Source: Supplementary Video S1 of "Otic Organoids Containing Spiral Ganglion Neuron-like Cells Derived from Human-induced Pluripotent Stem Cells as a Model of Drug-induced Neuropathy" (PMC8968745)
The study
The authors grow otic organoids from human induced pluripotent stem cells by 2D then 3D culture, characterise the neuron-like cells at the organoid surface, and test how drugs affect them.

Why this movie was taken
It is part of the functional description of the neuron-like cells; no toxic drug is involved. Organoids were treated with an AAV carrying the calcium sensor GCaMP6s under the synapsin promoter, intended for neurons, and imaged two weeks later on a Nipkow (spinning) disk confocal microscope with 488 nm excitation. Single greyscale panel; brighter means more calcium-dependent fluorescence. The printed label appears to give extracellular potassium in mM: 3K in the first frame, 40K in the last. The paper used 20 and 40 mM K+ solutions; whether a 20 mM step also appears here is not stated. The printed clock runs from -15.00 to 74.70 s, about 0.3 s per distinct image; each image seems to be shown twice. No scale bar is given.

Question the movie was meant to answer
Does intracellular calcium in the labelled cells change when extracellular potassium is changed and, if so, when and in which parts of the cells?

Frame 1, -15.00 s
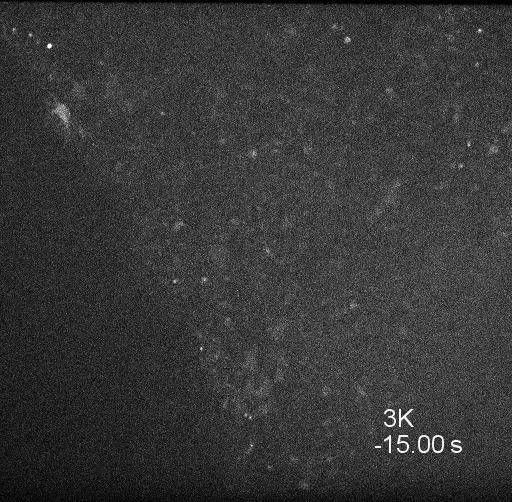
The surface cells of this human otic organoid are sitting near rest in 3 mM potassium, their cytosolic calcium apparently low. Neuron-like cells that switched on the synapsin promoter make GCaMP6s, whose fluorescence rises when calcium binds its calmodulin domain. In neurons generally, pumps and exchangers hold free calcium near 100 nM, and the steep potassium gradient keeps the membrane too negative for voltage-gated calcium channels to open. Raising external potassium to 40 mM should shift the potassium equilibrium potential from roughly -100 to about -30 mV, depolarising any cell with a potassium-dominated resting potential. Cells that own functional voltage-gated calcium channels should then fill with calcium, so the test asks whether these cells are excitable, not merely neuron-shaped.

At present the tissue, bounded by a dim cell-free region, is only slightly brighter than background. One soma-sized cell at its edge stands out, with a faint extension trailing along the margin; it may hold more calcium or simply more sensor, which a single frame cannot separate. Scattered faint patches are probably other expressing cells, dim because GCaMP6s is weakly fluorescent at low calcium. The sharp, tiny bright points could be neurite varicosities, debris or autofluorescent granules; only a response to potassium would help distinguish them.

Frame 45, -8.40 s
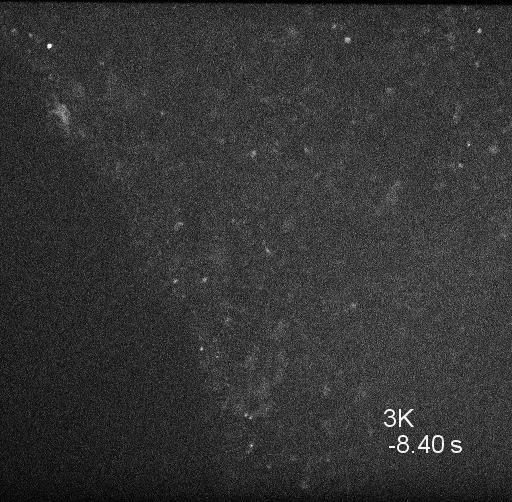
The surface cells stay at rest in 3 mM potassium, with no sustained or coordinated calcium rise over these 6.6 s. GCaMP6s outlasts the calcium entry it reports: in mouse sensory neurons a single-spike signal decays with a time constant near 0.7 s (PMC5898788). Synchronous bursting strong enough to load the somata should therefore have shown up as many cells brightening together, and none do. Either the cells are mostly silent or their isolated spikes admit too little calcium to exceed the noise.

A short beaded process inside the tissue flickers from frame to frame, but its signal stays within the noise throughout, so it gives no evidence of spontaneous calcium entry. The edge cell loses roughly a tenth of its brightness in the first few seconds and then steadies. The whole tissue dims a little over the same time, so bleaching or light adaptation of the sensor explains at least part of this, more simply than calcium clearance. This quiet baseline means that a later widespread rise could be more confidently tied to potassium.

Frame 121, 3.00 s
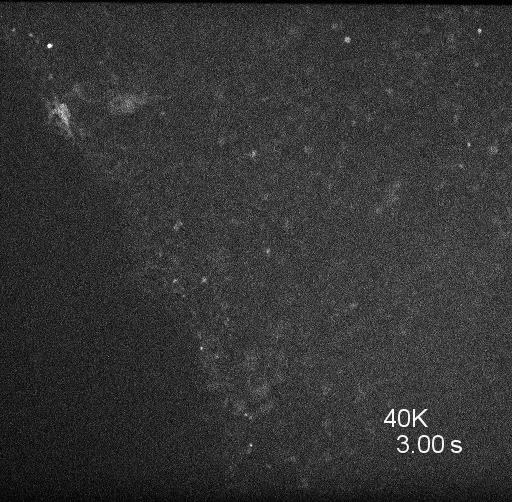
Neuron-like cells begin to take up calcium within about 1-3 s of the switch to 40 mM potassium. The edge cell leads, brightening steadily from about 1 s. The cell a short way inside it, called the first responder because it is the first to light up from near invisibility, begins at about 2 s; by 3.00 s its soma glows and a thin process points into the tissue. Such rises fit depolarisation opening voltage-gated calcium channels, with GCaMP6s adding some delay. The edge cell's gain shows that it had calcium in reserve and was not simply rich in sensor.

Before the switch, the edge cell alone makes a small, slow rise that peaks near -6.5 s and subsides by about -2 s. A modest spontaneous calcium change would fit, so this cell may be the more active one at rest. The other cells stay quiet until potassium arrives.

A thin neurite running along the tissue margin, well away from the first responder, also begins to light at about 2.4 s. The high-potassium solution has therefore probably reached a long stretch of margin already, and the somata still dark may need more depolarisation or time. The tiny bright points are steady so far, but potassium may not have reached them all.

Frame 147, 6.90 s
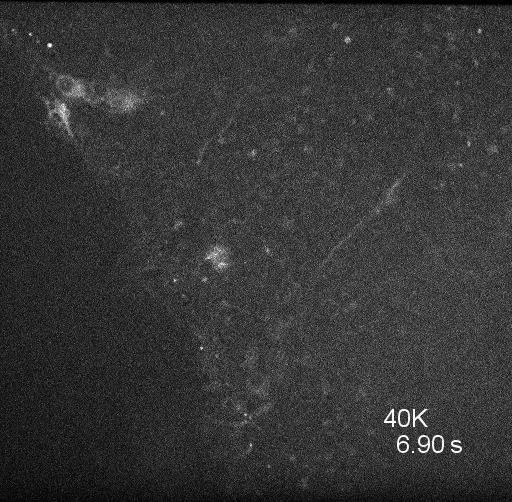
More neuron-like cells are now loading calcium, one after another, which makes a chance spontaneous event unlikely. A soma farther along the tissue begins to glow between 4 and 5 s and is strongly lit by 5.55 s. A cell touching the first responder follows by 6.30 s, nearly invisible moments before. Each switches on within one to two seconds, as expected if depolarisation opens voltage-gated calcium channels once a threshold is passed. That late neighbour argues against a simple potassium front sweeping in from the margin; cells probably also differ in excitability, channel number or local access. Its dark centre is probably the nucleus, from which GCaMP6s is largely excluded, so the rise reports cytosolic calcium.

Neurites respond too: a thin process appears by 5.55 s, and a long one joined to a spindle-shaped soma lights up between about 6.2 and 6.90 s, far too fast for growth. The first responder keeps climbing, suggesting continuing entry. The edge cell peaks near 5.5 s and is slightly dimmer by 6.90 s. The brightest tiny point near the margin shows no rise at any time, favouring debris or autofluorescence, but it too starts to dim after about 6 s, so the margin is probably beginning to move in focus.

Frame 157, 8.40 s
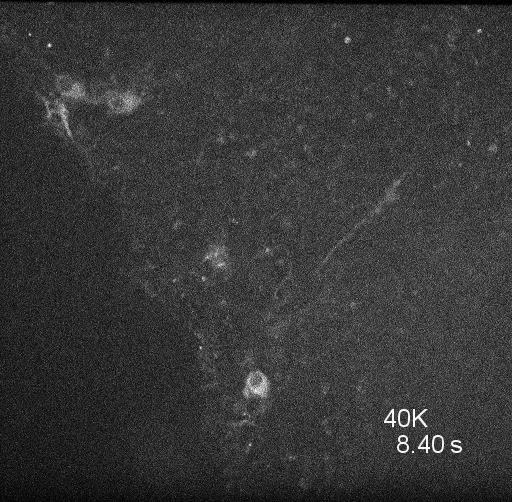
Another neuron-like cell near the tissue edge, far from the first responders, fills with calcium. Its soma is barely visible at 6.90 s, distinct by 7.20 s, bright by about 7.65 s and still bright at 8.40 s. This steep rise, about 7 s after the switch, suggests that the delay lies mostly before calcium entry, probably in potassium reaching this cell and depolarising it to channel threshold. The cytoplasm lights up all around a dark nucleus. A diffuse glow just outside the tissue edge beside this cell appears with it, between about 6.5 and 8 s, and is probably another responding cell lying outside the focal plane.

The spindle cell's long neurite brightens further to a maximum near 8 s, and a faint, curved neurite leading toward the late cell becomes clear by about 8 s, so the response is still recruiting processes. The soma farther along the tissue, which responded near 5 s, is now fading, as are the edge cell and the thin process seen near 5.5 s. Calcium channels may be inactivating while pumps and exchangers clear calcium. However, the unresponsive bright point at the margin dims too, so a focus shift probably contributes.

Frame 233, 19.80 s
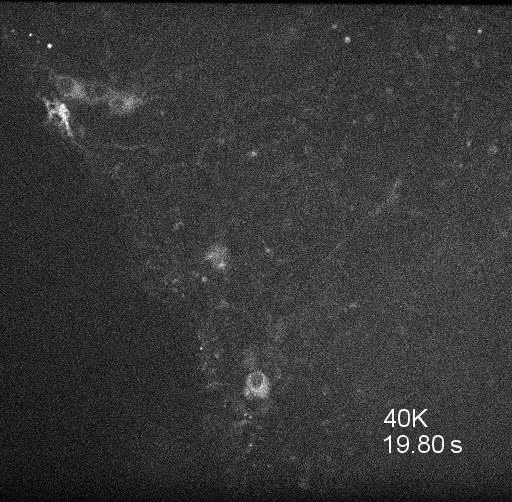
The responding neuron-like cells now hold calcium high instead of returning to rest. The first responder, its neighbour and the late cell near the tissue edge are dimmer than at their peaks but still well lit more than 10 s after they filled. In other neurons, raised potassium keeps calcium elevated for as long as it is present, through L-type, N- and P/Q-type channels and NMDA receptors together (PMC7711227). Influx balanced by pumps and exchangers could produce this plateau, but the movie does not identify the channel.

The margin moves out of focus near 10 s and returns by about 14-20 s: the unresponsive bright point fades and then regains the brightness it had at 5.5 s. The soma that responded near 5 s dips and recovers with it, so its earlier fading was mostly focus. The edge cell also dips and recovers, but at 19.80 s it is brighter than at 5.5 s, and its process reaching into the tissue, faint until then, has strengthened after about 16 s. Since the bright point matches at those two times, this extra gain is probably real, later calcium loading. The spindle cell's long neurite and the curved neurite fade but stay above rest. A small triangular cell body with fine processes, just visible at rest, also begins to brighten.

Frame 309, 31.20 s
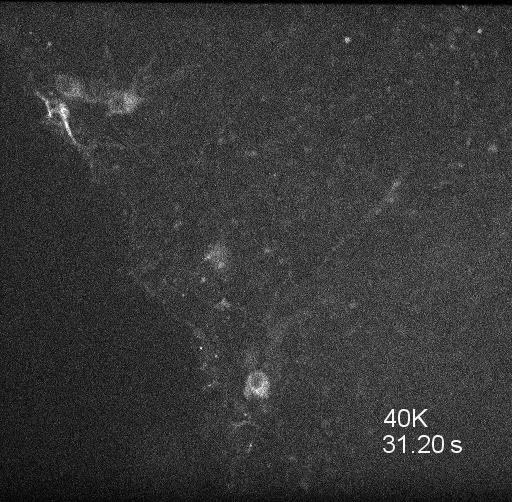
The neuron-like cells are sustaining their calcium load under 40 mM potassium, with no new wave of steep somatic responses. The late cell near the tissue edge remains almost as bright about 24 s after it filled, the first responder even recovers slightly, and its neighbour declines only a little. Entry must therefore still roughly balance extrusion, unless clearance is very slow; GCaMP6s decay alone is too quick to explain this.

The edge cell peaks near 22 s and then dims, as do its inward process and the unresponsive bright point. Meanwhile, deeper or shallower structures gain: the spindle cell's long neurite strengthens from about 22 s, fine branches extend from the first-responding pair, the edge cell's extension along the margin sharpens, and the margin neurite lit since about 2-3 s becomes easier to trace. This exchange suggests that the tissue is moving through focus, perhaps from solution flow or potassium-induced swelling. The spindle neurite thus probably kept its calcium while it seemed to fade. The small triangular cell body brightens steadily, with processes now leaving both sides. It was already faintly visible at rest, so slow calcium loading is possible, but focus drift could do the same.

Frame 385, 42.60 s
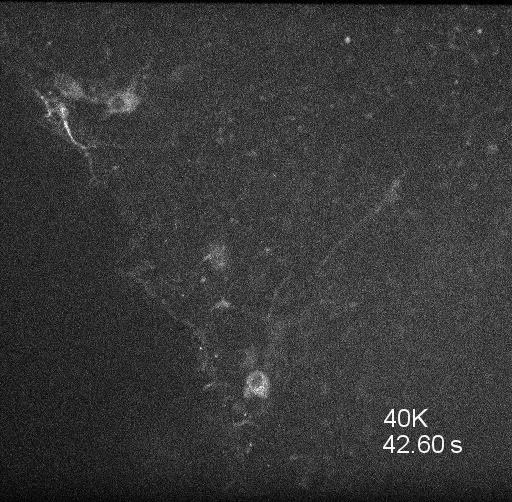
The neuron-like cells stay on their calcium plateau, with no steep new somatic response. The late cell near the tissue edge still has bright cytoplasm around its dark nucleus about 35 s after it filled, and the first-responding pair also remains lit. None of these somata shows clear repeated rises and falls. In the companion recording of this field at 20 mM potassium, the first responder's neighbour instead cycles every 5-8 s, so the sensor could have shown such cycles here. The smoothness fits a membrane held steadily depolarised by 40 mM potassium, probably with sodium channels largely inactivated; in cultured cortical neurons, 10 mM potassium or more already abolishes spiking while calcium stays raised (PMC7711227). Spiking too fast for GCaMP6s to resolve cannot be excluded.

The edge cell's soma keeps dimming until about 38 s while its extension along the margin grows clearer, and the unresponsive bright point goes on fading, so the focal plane is probably passing from the cell body to its process. The spindle cell's neurite looks more continuous, and the curved neurite near the late cell, first lit near 8 s, is again easy to trace; it has returned rather than newly responded. The small triangular cell body brightens further, through focus or slow loading.

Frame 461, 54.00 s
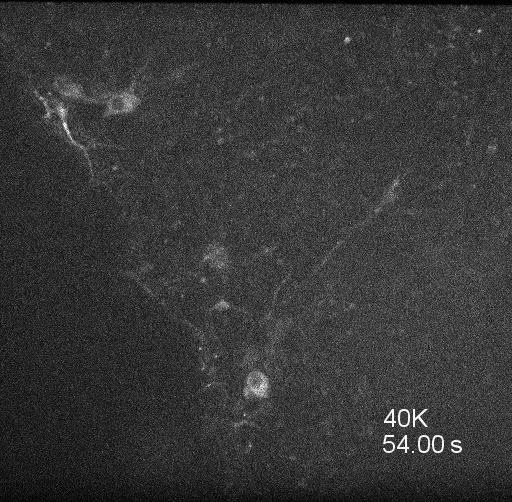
The neuron-like cells are still holding their calcium plateau, now about 46 s after the late cell near the tissue edge filled. This cell and the first-responding pair show neither a return to rest nor a second climb, and the late cell's cytoplasm is as bright as it was 11 s earlier. Extrusion probably still matches entry, and calcium regulation is not visibly failing. The edge cell, which dimmed earlier as its soma left focus, has also settled at a steady level.

Processes remain lit as well as somata. The spindle cell's neurite, the curved neurite near the late cell, the margin neurite and the edge cell's extension all keep nearly constant contrast through this interval, and short processes stand out beside the first-responding pair. Thin neurites have a large membrane area for their volume, so even a small persistent current could keep them loaded. No wave of calcium travels along them, and their steadiness suggests that focus has nearly stopped drifting. The small triangular cell body gains only a little more, approaching its own plateau.

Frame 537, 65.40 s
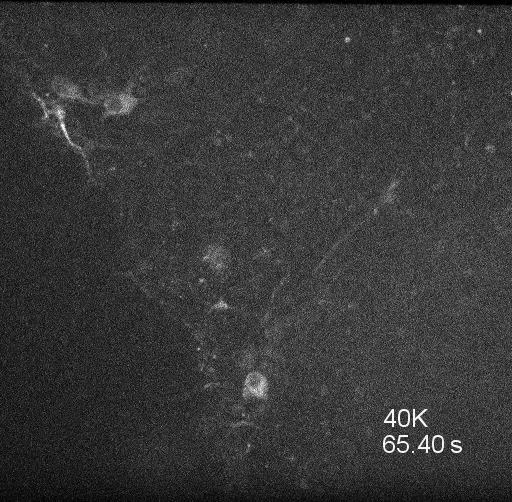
The neuron-like cells keep cytosolic calcium high under unbroken 40 mM potassium, now more than a minute after the first responder filled. The late cell is unchanged, with a bright cytoplasm around a dark nucleus and no obvious swelling or blebbing, which argues against gross membrane failure; the first-responding pair dims by only a few per cent. Persistent channel entry remains the simplest explanation, although slowed sodium–calcium exchange in depolarised cells could help hold calcium up. These cells can clear calcium quickly: at 20 mM, in the companion recording, the soma that responded near 5 s here falls back to its resting level about 9 s after its peak, still in raised potassium. The long plateau at 40 mM is thus unlikely to reflect slow clearance alone.

The edge cell and the first responder's neighbour dim together for about a second near 63.5 s and recover, a shared dip that fits a brief movement better than calcium clearance. The process along the tissue margin and the edge cell's extension are slightly weaker afterwards but not lost. The spindle cell's neurite and the curved neurite near the late cell remain traceable.

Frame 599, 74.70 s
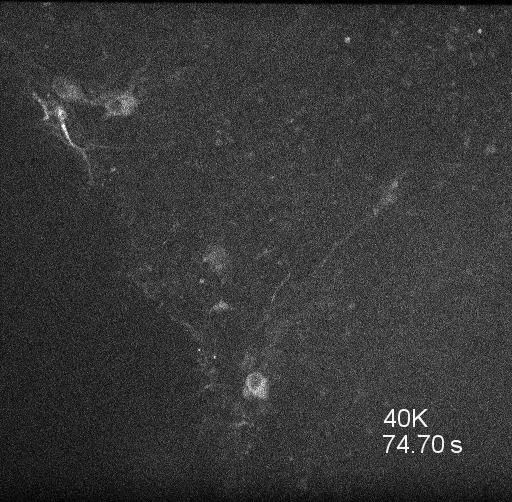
The neuron-like cells end the recording still on their calcium plateau, about 70 s after the first responder filled and with 40 mM potassium still present. The late cell keeps bright cytoplasm around a dark nucleus, and it and the first-responding pair change by no more than a few per cent, within what bleaching or focus could produce. The edge cell is steady. The margin neurite and the edge cell's extension regain the contrast they lost near 64-65 s, and the edge cell's inward process stays faintly traceable throughout. With the somata steady, these small recoveries favour movement through focus over local calcium clearance and reloading.

Overall, a minority of surface cells respond to depolarisation with a staggered, steep calcium rise in somata and neurites that then persists. This fits functional voltage-gated calcium channels, probably including a slowly inactivating type. Without channel block, calcium-free solution or a return to 3 mM, the entry route and recovery remain untested, and unlit cells may simply lack sensor.

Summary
Neuron-like surface cells of this otic organoid make GCaMP6s from the synapsin promoter, so their fluorescence reports calcium. In 3 mM potassium (-15 to 0 s) they stay quiet and mostly dim, apart from a small, slow rise in the edge cell near -6.5 s. In 40 mM, the potassium equilibrium potential should become much less negative, depolarising the cells and opening any voltage-gated calcium channels.

The edge cell brightens from about 1 s, the first responder from about 2 s, and a neurite along the margin from about 2.4 s. A soma farther along the tissue follows at about 5 s, a cell touching the first responder by 6.30 s, and the late cell near the tissue edge between 6.90 and 7.65 s. A spindle cell's long neurite is lit by 6.90 s, too soon for growth.

Calcium then stays up in several somata until 74.70 s, as if entry nearly balances extrusion. The late cell stays bright, whereas the soma that responded near 5 s ends dimmer. The edge cell brightens until about 22 s and then dims as it leaves focus. A small triangular cell body brightens slowly, and neurites vary in contrast with focus, so these later changes are hard to interpret.

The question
Yes: calcium rises in a minority of cells after potassium goes from 3 to 40 mM, starting within about 1-2 s and spreading cell by cell until about 8 s. It rises in the cytoplasm of somata and in some neurites; the nuclei look dark, but the sensor is largely excluded there, so nuclear calcium is not tested.

The movie answers clearly that calcium changes and when, but only partly where, because focus drift affects thin processes. Compare -15.00 s with 6.90 s for onset, 19.80 s for the late cell, and 54.00 and 74.70 s for persistence. No 20 mM step, return to 3 mM or channel block appears in this movie. The paper's second movie takes the same field from 3 to 20 mM: the same cells start dim and respond again, so these cells were at low calcium before both tests, whichever came first.

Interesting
Onset differs between neighbours, yet the order is reproducible. At 20 mM the first responder, the soma farther along, the touching neighbour and the late cell respond in the same order, but at about 15, 32, 38 and 50 s. Each cell probably has its own threshold, reached sooner in stronger potassium; the neighbour's lag argues against a simple potassium front. I am confident in the order, less so in the cause, because perfusion speed may differ between recordings. Patch clamp, or a dye in the perfusate to time its arrival, would test this.

Potassium level also changes the form of the response. At 40 mM calcium holds a smooth plateau; at 20 mM the neighbour cycles every 5-8 s and two other somata fall back at or near rest within about 10 s of their peaks. Quick clearance at 20 mM makes continuing entry the likelier cause of the 40 mM plateau. Persistent L-type current is plausible, but other channels or store release could contribute. I am confident of the plateau, not its source. Nifedipine, calcium-free solution, store depletion and potassium washout would separate these.

The margin moves during high potassium: an unresponsive bright point there fades near 10 s, returns by 20 s and is almost gone by 54.00 s. Cells may be swelling through potassium chloride uptake, or flow may be pushing the organoid; my confidence is low. Z-stacks with a calcium-insensitive marker, and an isosmotic exchange at 3 mM, would distinguish them.

